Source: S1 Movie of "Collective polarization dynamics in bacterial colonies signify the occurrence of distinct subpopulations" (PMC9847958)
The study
The authors let gonococci assemble into spherical colonies by means of type 4 pili, and use live confocal microscopy to follow the membrane potential of cells within them during early colony development.

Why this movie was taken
It is part of the basic description of single cells in freshly assembled colonies, without antibiotic, probably in a flow chamber supplied with fresh medium at 37 °C. The strain appears to be wt green (NG194), which makes sfGFP. Both panels show the same colony in one confocal slice. Left, red: TMRM, a cationic dye that gathers in cells according to membrane potential; brighter means more polarized (inside more negative). Right, green: sfGFP, used to locate cells and to check whether a red change could come from vertical movement. The white arrow marks the same position in both panels. One frame per minute, 12 frames; no clock is printed. Scale bar 5 µm.

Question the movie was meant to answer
How does the TMRM signal of individual cells, including the one at the arrow, behave over minutes, and how does it compare with neighbouring cells and with the sfGFP signal?

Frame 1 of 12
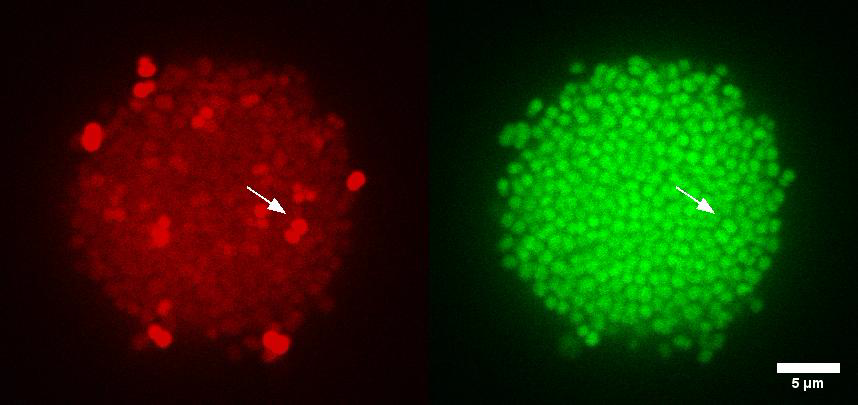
These gonococci are held together by type 4 pili, whose cycles of extension, binding and retraction pull the cells into a dense sphere, here about 23 µm across in this slice. Each cell's respiratory chain pumps protons out across the inner membrane, making the inside negative; that potential helps drive ATP synthesis and transport. TMRM follows it by accumulating in the more negative cells, so the experiment asks whether potential is steady and shared, or changes cell by cell over minutes.

At the start, polarization is already uneven. Most cells hold a similar, low level of TMRM, while a few single cells and pairs hold far more, both at the colony edge and inside, including the pair just beyond the arrow tip. The pairs are probably diplococci, sisters not yet separated, which may share a physiological state. The sfGFP signal is much more even: the TMRM-rich interior cells are mostly well in focus, but many cells just as bright in sfGFP hold little TMRM, and some TMRM-rich cells at the rim are rather dim in sfGFP. Focus or cell density therefore cannot easily explain the contrast. Hyperpolarization is the likely reading, though easier dye entry through an altered envelope could also raise TMRM. One frame cannot tell whether these states are lasting or transient.

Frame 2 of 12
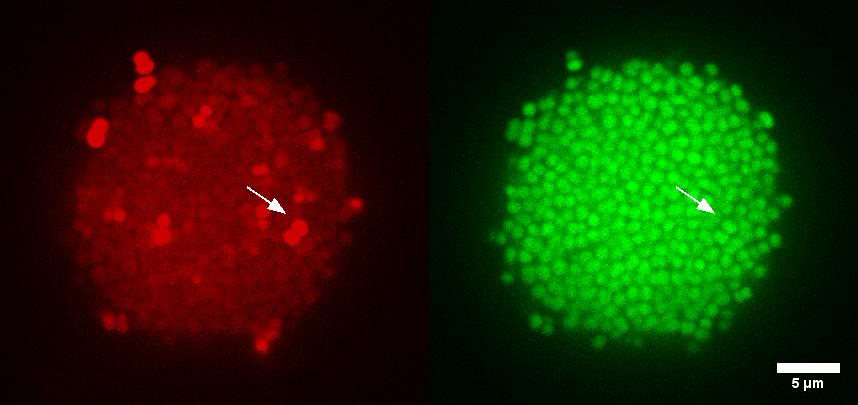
The polarized state outlasts a minute in the interior: the pair beyond the arrow tip stays in place and remains far richer in TMRM than its neighbours, as do the pair deep on the opposite side and a few weaker cells. Any slight gain in the arrow pair is too small to call. Adjoining cells stay low, so the high potential does not visibly spread. Each cell or sister pair seems to set its own potential, with no sign yet of coupling across cell contacts.

The rim behaves differently. Strongly polarized pairs at the lower edge have gone or given way to dimmer cells, and the bright cell on the arrow side is replaced by a smaller, weaker signal farther along the edge. The sfGFP-marked cells there have also rearranged, so these losses cannot be read as depolarization; cells probably moved within or out of the slice. Surface cells have fewer neighbours, and pilus retraction probably shifts them more easily.

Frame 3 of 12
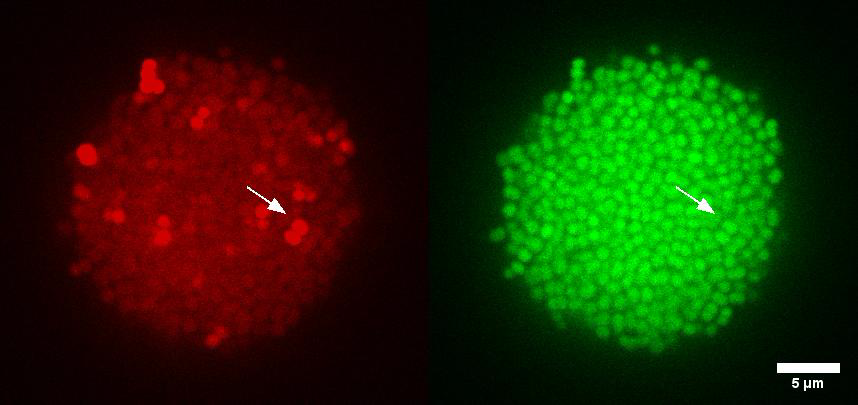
The interior cells hold their potentials for a second minute while the colony surface keeps remodelling. The pair beyond the arrow tip and the pair deep on the opposite side keep their places and high TMRM, and adjoining cells remain low. A few weaker cells near the arrow look slightly brighter, but by no more than a small focus shift could produce. Polarization therefore persists longer here than a spike of seconds would, though brief fluctuations between frames would be missed.

At the rim, the TMRM-rich group that jutted outward now sits closer against the colony, and sfGFP shows its cells joining the mass, probably drawn in by pilus retraction. A strongly polarized pair on the flank appears to have shifted along the edge and now looks rounder, as if turned end-on. If these are the same cells, high potential travels with the cell rather than belonging to a site. The lower-edge signals have again been replaced, which fits cell turnover within the slice rather than depolarization.

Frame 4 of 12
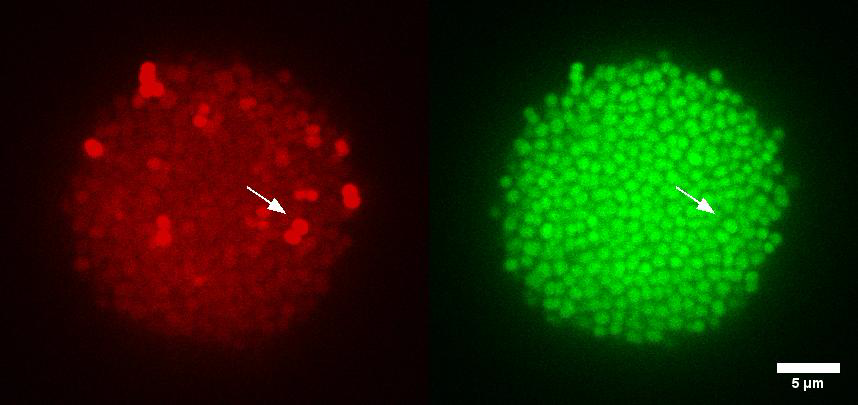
The deep cells keep their separate potentials for a third minute: the pair beyond the arrow tip stays rich in TMRM and in place, as does the group across the interior, and their neighbours remain low. Such stability argues against a colony-wide swing in potential or one passed between touching cells, though three minutes is still short for a slow change.

A strongly polarized pair now sits on the rim nearest the arrow, where TMRM was low a minute ago. The sfGFP-marked cells on that flank have changed arrangement too, so the pair most likely moved into the slice already polarized, carried by pilus-driven surface motion; rapid hyperpolarization in place cannot be excluded.

Elsewhere, the bright cells at the lower edge and a weaker pair just inside the opposite flank have disappeared. sfGFP again shows rearranged cells near these edges, so depolarization cannot be separated from movement. The undisturbed interior remains the better place to judge real changes in potential.

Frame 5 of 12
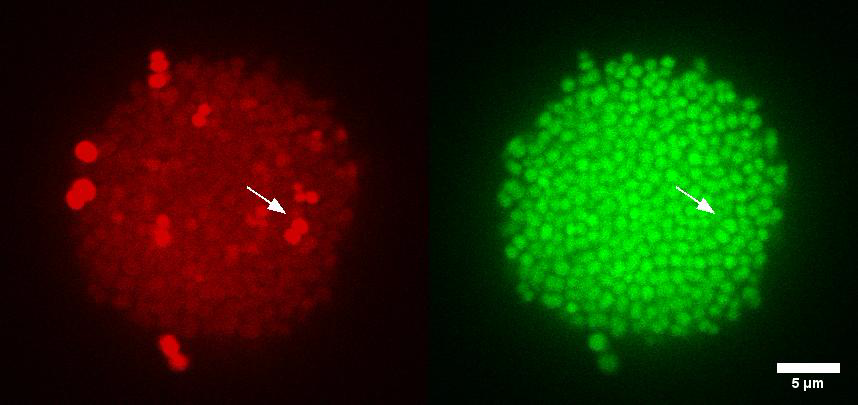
The colony surface keeps exchanging cells, and the most TMRM-rich ones are often those that sit loosely on it. A strongly polarized pair now hangs off the lower edge, where there was none a minute ago. sfGFP shows the same two cells newly there, the outer one dim, so they came into the slice, either from the medium or along the surface; they did not hyperpolarize in place. Another polarized pair has appeared on the flank away from the arrow, and the one on the rim nearest the arrow is gone, probably by movement too.

Exposure to fresh medium or dye cannot be the whole cause, because most rim cells stay low. Projecting cells may have fewer pilus contacts or a different physiological state, but the movie does not test this.

The arrow pair and the other deep groups keep their places and their high TMRM into a fourth minute, with neighbours still low and no clear spread or depolarization.

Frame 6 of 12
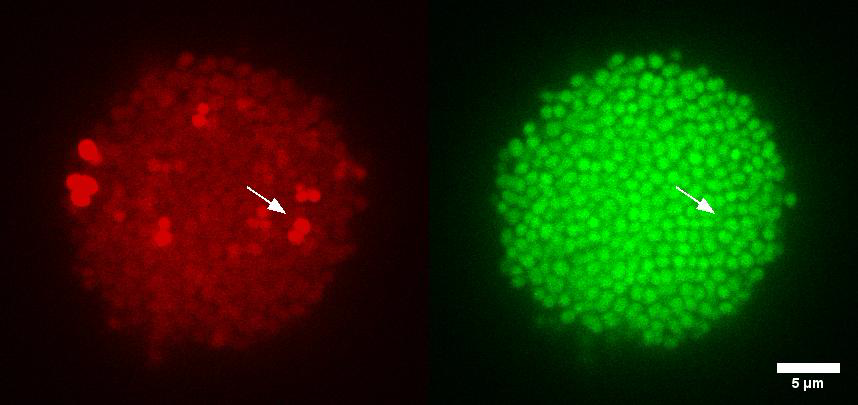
The loosely held surface cells are exchanged again while potentials in the interior persist. The polarized pair that hung off the lower edge is gone, and its sfGFP has gone with it, leaving only a faint blur in both channels nearby. The pair therefore most likely swung or drifted out of the slice rather than depolarizing. The TMRM-rich group jutting from the upper edge has also vanished together with its sfGFP protrusion. On the far flank, the polarized cluster now shows three lobes instead of two, probably because a cell turned or moved into the slice.

One cell now projects from the rim nearest the arrow with clear sfGFP but only modest TMRM, so sitting exposed on the surface is not enough to hyperpolarize a cell.

The arrow pair and the other deep groups keep high TMRM into a fifth minute. The general interior keeps the same low level, so there is no colony-wide drift in potential or dye loading, and no cell clearly switches state.

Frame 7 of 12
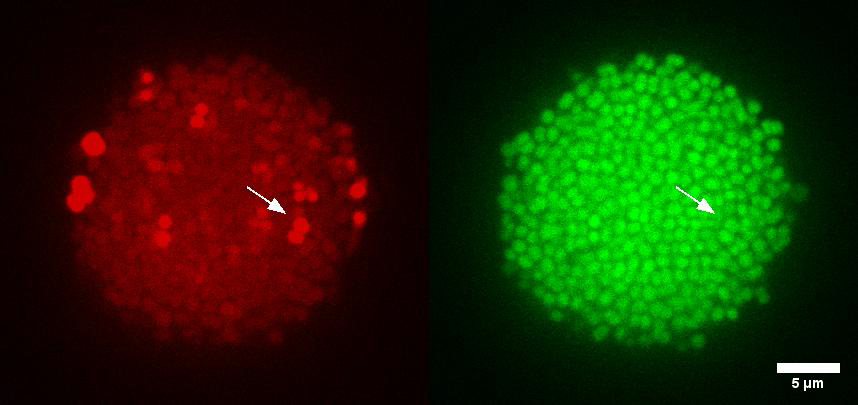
The colony surface brings new strongly polarized cells into the slice, while the deep cells keep the potentials they had. Two TMRM-rich cells or pairs now sit on the rim nearest the arrow, where TMRM was modest a minute ago. The projecting cell there has been replaced in sfGFP by a faint blur farther out, and its neighbours have rearranged. Pilus-driven movement is therefore the likelier cause, though rapid hyperpolarization of a cell already there cannot be ruled out. Another polarized pair has appeared at the upper edge with only weak sfGFP, so more cytoplasm in focus cannot explain its high TMRM. Cells newly projecting from the lower edge stay low, again showing that exposure is not sufficient.

On the far flank, the three-lobed cluster looks two-lobed again, which fits turning better than depolarization.

The arrow pair remains high for a sixth minute, as do the other deep groups; small shape changes among them suggest slight tilting, with no clear switch or spread to neighbours.

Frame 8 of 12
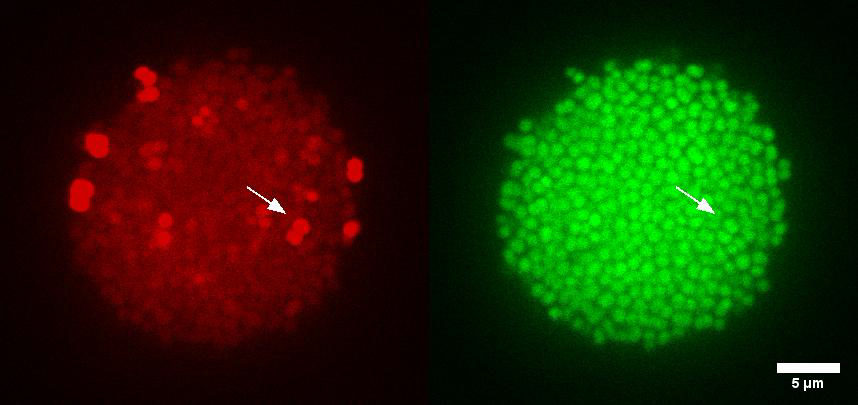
Some interior cells fade in TMRM, probably because they tilt or sink partly out of the slice, while the arrow pair keeps its high potential for a seventh minute. In the cluster between the arrow pair and the upper flank, two of the three bright cells drop almost to the level of their neighbours, yet the third stays bright. The middle one loses its sharp sfGFP spot at the same time, which points to movement; sfGFP is less clear for the other. The pair deep near the upper edge also becomes smaller and dimmer, and both its cells blur in sfGFP too. A fall in potential would lower TMRM without touching sfGFP, so these cells give no good evidence of depolarization. The arrow pair a cell or two away and the pair across the interior are unchanged, so the shift is local.

At the rim, polarized cells become fuller in the slice. The upper-edge group enlarges as an sfGFP-marked cell newly projects there. Near the arrow, a clear TMRM-rich diplococcus sits farther up the edge, with matching sfGFP. Pilus-driven rearrangement probably explains both, rather than hyperpolarization in place.

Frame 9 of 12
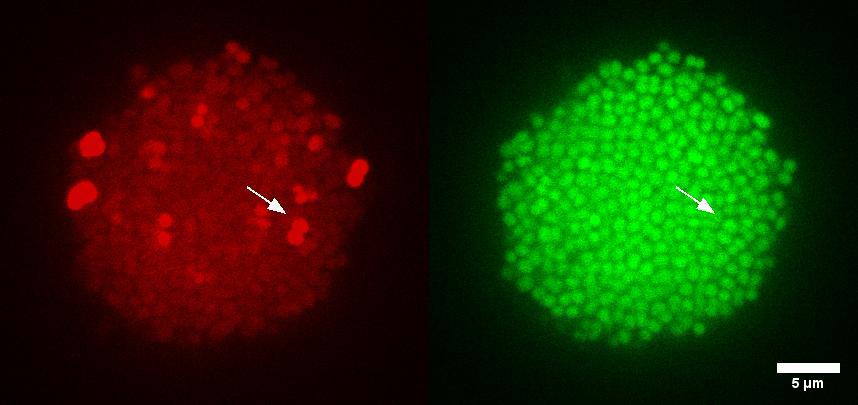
The interior dimming of a minute ago has largely reversed, and sfGFP recovers with it, which supports tilting over depolarization. The cluster between the arrow pair and the upper flank is again TMRM-rich, with three lobes, and its middle cell is again a sharp sfGFP spot. The pair deep near the upper edge is again two distinct cells and sharpens partly in sfGFP. Since the arrow pair and the group across the interior did not dim, cells probably shifted locally rather than the whole colony; a brief dip in the one cluster cell without a clear sfGFP match cannot be excluded. One cell just inside the upper flank also gains TMRM, which is ambiguous. The arrow pair stays high for an eighth minute, with its neighbours low.

At the surface, the diplococcus on the arrow side turns and swings outward in both channels, keeping its high TMRM as it moves. The polarized group at the upper edge is mostly gone, along with its sfGFP protrusion, and a new, moderately polarized pair projects from the top with matching sfGFP. Pilus-driven movement probably accounts for these changes. The polarized rim cell nearest the arrow has vanished too, but sfGFP there does not clearly separate movement from depolarization.

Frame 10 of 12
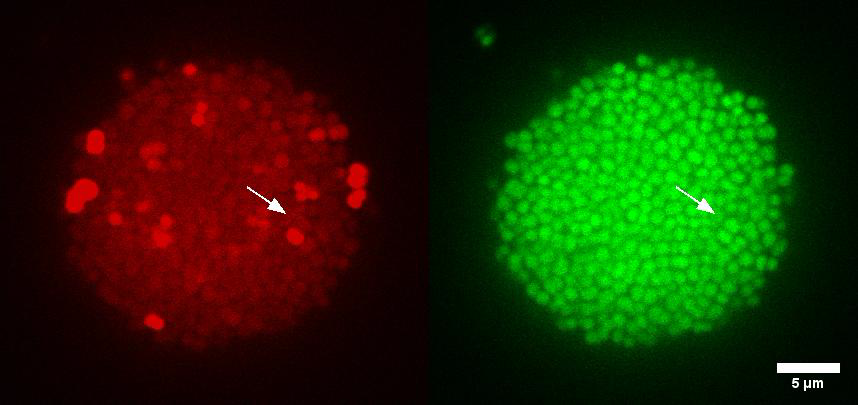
One cell of the arrow pair loses its high potential within a minute while its sister stays polarized. The cell nearer the arrow tip falls in TMRM to about the level of its low neighbours. Yet in sfGFP that same cell is still there, as bright and sharp as a minute ago and displaced by only about 0.2 µm, so it has not tilted or sunk out of the slice. The sister and the three-lobed group nearby stay bright, which also argues against a shift of focus. Single-cell depolarization is therefore the best reading, with dye leaving as the inside becomes less negative. It means that two touching cells, probably sisters, control their membranes separately. The movie does not show the cause, which could be an ion flux or a change in respiration. No adjoining cell falls with it.

Across the interior, on the far side from the arrow, two single cells become TMRM-rich without a matching gain in sfGFP. They may have hyperpolarized, but their sfGFP spots are too indistinct to be sure the same cells were there before.

At the surface, polarized pairs again appear on the lower edge and on the arrow-side rim, probably by movement. An sfGFP-marked cell pair floats free in the medium without visible TMRM, but may have drifted between channel exposures.

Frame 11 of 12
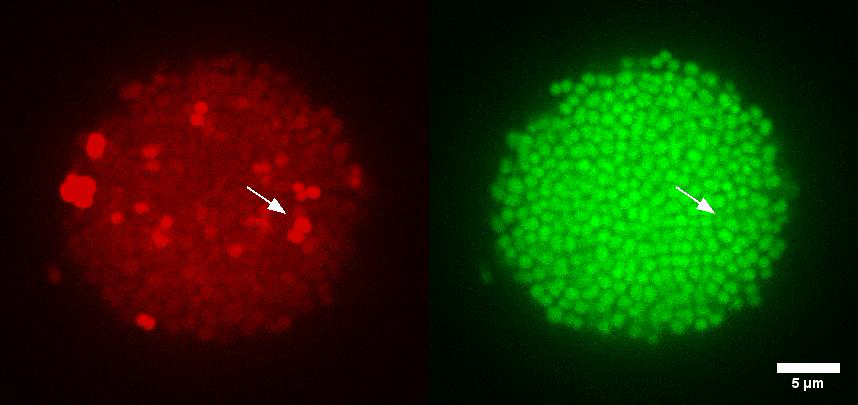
The faded cell of the arrow pair regains its high potential within a minute, beside a sister that stayed bright throughout. TMRM returns to the level it had before the dip, while sfGFP shows the cell in the same place before, during and after. Its sfGFP even dims slightly as TMRM recovers, the opposite of what a cell returning to focus would show. The cell therefore most likely depolarized transiently, for less than two minutes, and then repolarized. Such quick recovery means it was not dying or permanently leaky. One frame per minute cannot resolve how fast or how deep the dip was.

Several other interior cells brighten in this interval, including a pair and a single cell on either side of the arrow, and the nearby three-lobed group changes outline. These smaller gains are ambiguous: sfGFP does not rise with them, but the cells are less distinct in it. The two far-side cells that brightened a minute ago stay TMRM-rich.

At the surface, the polarized cells on the arrow-side rim leave only a thin, weak TMRM remnant, and their sfGFP protrusion is gone, so they moved out of the slice. The far-flank cluster becomes more lobed, probably as cells turn or join, while the lower-edge pair shifts along the edge and stays polarized.

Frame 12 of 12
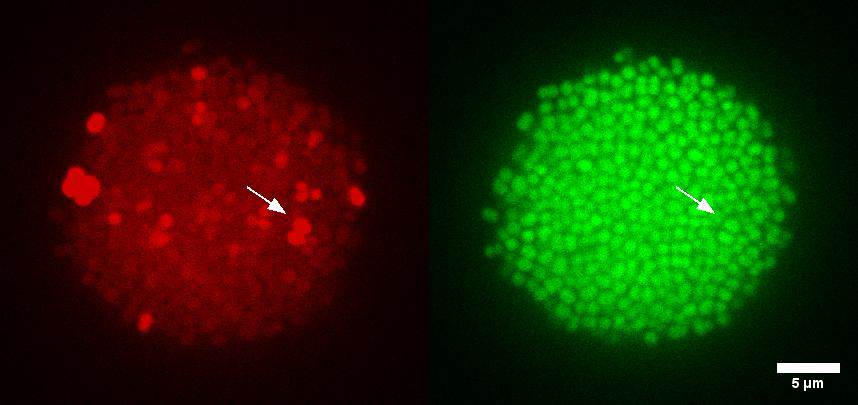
The arrow pair ends the movie highly polarized, with both cells rich in TMRM and their neighbours low. One of its cells has thus been polarized throughout the eleven minutes, and the other throughout except for its single transient depolarization, whose recovery now holds for another minute. Several scattered interior cells dim together, including the pair deep near the upper edge and two single cells farther in, while others nearby hold. sfGFP also softens slightly across the interior and shows changed packing, so tilting or a small vertical shift is likelier than simultaneous depolarization.

At the surface, strongly polarized cells appear at the upper edge and on the arrow-side rim as sfGFP-marked cells rearrange, probably carried in by pilus-driven movement. The far-flank cluster and lower-edge pair turn but keep their TMRM.

Overall, high potential belongs to individual cells, can persist for minutes, and never visibly spreads through contacts. sfGFP does not mirror it. The movie captures one convincing switch in place, the brief loss and return of TMRM in the arrowed cell without its sister or neighbours; what triggers it, and what sets the polarized cells apart, remains untested.

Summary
Type 4 pili hold the gonococci in a dense sphere about 23 µm across, while each cell's respiration keeps its inside negative. TMRM reports that potential. From the start (0 min), most cells share a low level, while a few single cells and pairs hold far more TMRM. In the interior, the pair beyond the arrow tip and other deep groups largely keep their places and high TMRM to 11 min, and adjoining cells stay mostly low. Several deep cells dim at 7 min and largely recover at 8 min; most of them blur and sharpen in sfGFP too, so they probably tilted. The arrowed cell behaves differently: at 9 min it loses its TMRM down to its neighbours' level, beside a bright sister and with its own sfGFP unchanged, and at 10 min it is back. It most likely depolarized and repolarized within two minutes. At the surface, polarized cells come and go within a minute, usually as sfGFP-marked cells rearrange, probably through pilus retraction. A polarized cluster seen on the far flank from 4 min remains to the end. Potential is thus uneven between cells and mostly persistent in the deep groups, but a single cell can drop and restore it quickly.

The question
The movie largely answers the question. TMRM differs strongly between touching cells, a high state can last minutes (arrow pair, frames 1–12, apart from one cell in frame 10), and it does not visibly spread to neighbours. sfGFP is much more even, so the differences between cells are not simply differences in focus or cytoplasm. In frame 10 the arrowed cell shows a transient, single-cell depolarization: sfGFP keeps the same cell in place and in focus, the sister and touching neighbours do not follow, and TMRM returns in frame 11. Exchange for another cell at the same spot, twice in two minutes, is very unlikely but not strictly excluded. It is the one convincing case here, so the movie does not tell how common such events are, how deep they go, or what causes them. Two far-side cells that become TMRM-rich in frame 10 may be switches in the other direction, but sfGFP is too indistinct there. Most rim changes coincide with sfGFP rearrangement (frames 2–7).

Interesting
1. Many TMRM-rich cells are in pairs, which may mean that sisters inherit or share a state, yet one member of the arrow pair dips alone. A shared high level may thus coexist with separately controlled membranes. I am fairly sure of the pairing and of the lone dip, but unsure of kinship. Following divisions in TMRM at a few seconds per frame, and comparing sisters with unrelated touching cells, would test this.

2. Some of the brightest rim cells, such as the far-flank cluster in frames 7–12, are rather modest in sfGFP. Altered metabolism, weaker expression or a more dye-permeable envelope could explain this; edge focus could too. I have low confidence. Three-dimensional stacks, a second potential dye, a protonophore control and a viability stain would separate these.

3. Deep cells hold their positions while surface cells are exchanged within minutes. This fits modelling of gonococcal colonies, in which surface cells are more motile than those in the bulk, alongside fewer actively pulling pili and larger fluctuations in their number (PMC8132470). I am fairly confident of the difference, but not of its cause here. Tracking cells in three dimensions, in wild type and in strains with altered pilus retraction, would test it, and would show whether mobility relates to TMRM.

